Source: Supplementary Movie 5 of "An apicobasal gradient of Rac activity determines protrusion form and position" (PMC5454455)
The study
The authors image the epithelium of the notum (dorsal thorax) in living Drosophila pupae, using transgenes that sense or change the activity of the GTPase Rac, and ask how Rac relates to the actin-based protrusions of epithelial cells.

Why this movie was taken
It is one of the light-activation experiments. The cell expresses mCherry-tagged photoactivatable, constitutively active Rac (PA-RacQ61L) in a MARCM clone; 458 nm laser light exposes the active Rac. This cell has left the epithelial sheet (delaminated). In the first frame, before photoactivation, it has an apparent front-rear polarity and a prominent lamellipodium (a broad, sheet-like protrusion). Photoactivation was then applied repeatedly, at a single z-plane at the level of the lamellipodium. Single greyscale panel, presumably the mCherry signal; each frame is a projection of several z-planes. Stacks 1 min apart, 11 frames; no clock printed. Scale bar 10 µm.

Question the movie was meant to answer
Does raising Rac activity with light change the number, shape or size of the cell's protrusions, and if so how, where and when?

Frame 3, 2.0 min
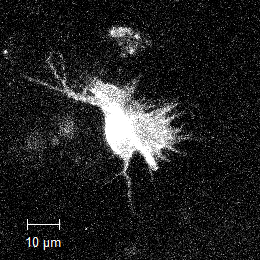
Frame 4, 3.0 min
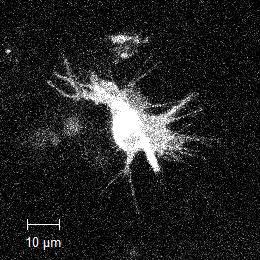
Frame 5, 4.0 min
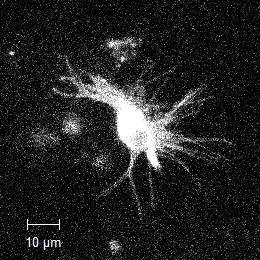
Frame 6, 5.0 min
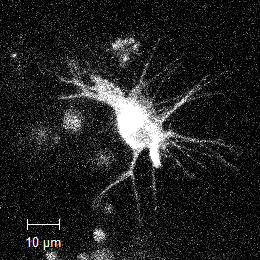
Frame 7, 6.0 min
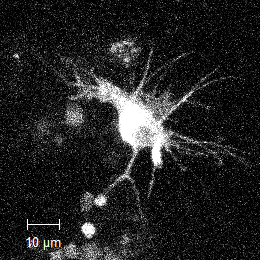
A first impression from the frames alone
Repeated light gives a sequence, not a plateau: the sheet expands, gives way to spikes, then a new sheet forms on a neighbouring flank. Seen: the sheet is largest at about 2 min, withdraws between lengthening spikes at 3-5 min, and sheet grows again from 6 min, mainly on the adjoining flank, becoming broad at 9-10 min. Established: active Rac drives SCAR/Arp2/3 branched actin, so a simple reading of more Rac predicts sustained sheet. Inference: above an optimum, Rac output may favour bundles over branched networks, or delayed inhibition or actin competition may create a locally refractory front, so that sheet returns in a less exhausted region. With about one cycle, an oscillator cannot be claimed.

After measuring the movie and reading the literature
Lit cell's sheet becomes spikes; another sheet forms
In the one cell filmed here, repeated light that switches on Rac is followed by brief growth of the front sheet, its withdrawal between long thin spikes, and a second sheet on the neighbouring flank, all of which the authors describe in their own movie legend.

This concerns one cell, and neither of the two other light-activation movies repeats its full sequence. There is no control movie, no Rac sensor and only one pre-light frame, so the pixels can confirm a sequence of shapes but not its cause.

A detached fly epithelial cell carrying light-activated Rac begins with a sheet at its front. After registration and removal of thin structures, the front sheet measures 63 µm² before light, about 90 µm² at 2-3 min and 35-39 µm² at 5-6 min. Spikes at its edge reach from about 18 to 27 µm as it withdraws. The flank goes from almost nothing to 155 µm² at 10 min. This order holds at all nine threshold and width settings and all nine shifts of the centre. The areas themselves vary with these choices.

The sequence is not clean. The flank starts spreading by 2 min, before the front retracts. The front partly rebounds at 7-8 min, to 58-71% of its peak. The cell also dims and beads drift in. Halving the brightness artificially reduces the front to 62 µm², so dimming may explain some of the loss, though not all of it, and it cannot create the flank sheet.

In a cell region within the epithelium the sheet shrinks between long spikes, although a crude count of thin pixels did not clearly rise. In a detached cell without a starting sheet, sheets grow and persist.

The authors' model, moderate Rac for sheets and more Rac for spikes, fits best if front and flank cross these levels at different times. That extension is my inference. Their group data support both transitions, and control filopodia do not lengthen. Against a simple reading, their mean sheet area falls from the first round, and in cultured cells light on Rac turns spikes into sheets. Delayed inhibition through Rho is possible but untested, and the front's rebound weakens the idea of an exhausted front.

The finding is already in the source paper. The movie legend says the sheet 'initially grows, but quickly retracts giving rise to long filopodia' while another 'grows de novo' at top right. What remains is small: numbers for one cell, and the remark that Figure 4b and 4e stop at round 5, before the second sheet becomes broad. A refractory-front claim would need many cells, a Rac sensor and graded light.

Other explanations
1) Delayed inhibition or a locally refractory front, for example Rac activating Rho (mammalian cells). For: flank fills while the front stays below its peak. Against: front partly rebounds at 7-8 min; movie 4 sheets persist. Needs a Rac/Rho sensor and many cells; cannot be run here. About 0.2.
2) Competition for actin or membrane, or relocation of the front. For: flank is largest when the front is low. Against: both grow at 2 min, and at threshold 50 both dip at 5 min and both rise at 6-7 min or so, so no strict exchange. About 0.15.
3) Ordinary protrusion turnover not caused by light. For: 1 cell, 1 pre-light frame. Against: the paper's control groups (text and Supp Fig 4e), which do not test the second sheet. About 0.15.
4) Focus change, dimming or out-of-plane ruffle. For: body dims and beads enter; simulated halving of brightness gives about a third of front-area loss. Against: the measured fall is larger and the flank brightens. About 0.1 for the sequence; likely a contributor to areas.

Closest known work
PMC5454455 (opened; nearest and decisive): its movie legend reports the whole sequence. Left as new: only numbers for this one cell, the partial front rebound at 7-8 min, and the note that Fig 4b/4e stop before the broad second sheet.
PMC10724141 (opened, passages): light-activated Rac1 stimulates Rho, with Rho following Rac in protrusion-retraction; mammalian cells, offers a mechanism, not this sequence.
PMC8042924 (opened, passages): continuous PA-Rac1 light turns filopodia into sheet-like ruffles in RPE1 cells; opposite direction.
PMC11519390, PMC7955166 (abstracts only): CYRI competes with SCAR/WAVE for Rac, a possible feedback.

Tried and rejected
Sector areas from the moving bright-body centroid: unreliable, because the saturated sheet counted as body and debris merged with the flank; at face value they put the front maximum at 4 min before a late rise, so they do not agree on the peak time. First registration failed on a code error. My earlier statement that the 7-8 min front bump is mostly bundled spikes was tested with wider opening and withdrawn: part of it persists. My earlier statement that spikes were tracked is withdrawn: they were seen as bands in an angle-time plot, not tracked. Thin-pixel counts in movie 6 do not show spike growth clearly (146 to 181 at threshold 40; 93 to 76 at 55), so spike growth there rests on the eye and the paper's Fig 4f. Oscillation: not supported with one partial rebound. Pure dimming or focus artefact: rejected for the order, not for exact areas.

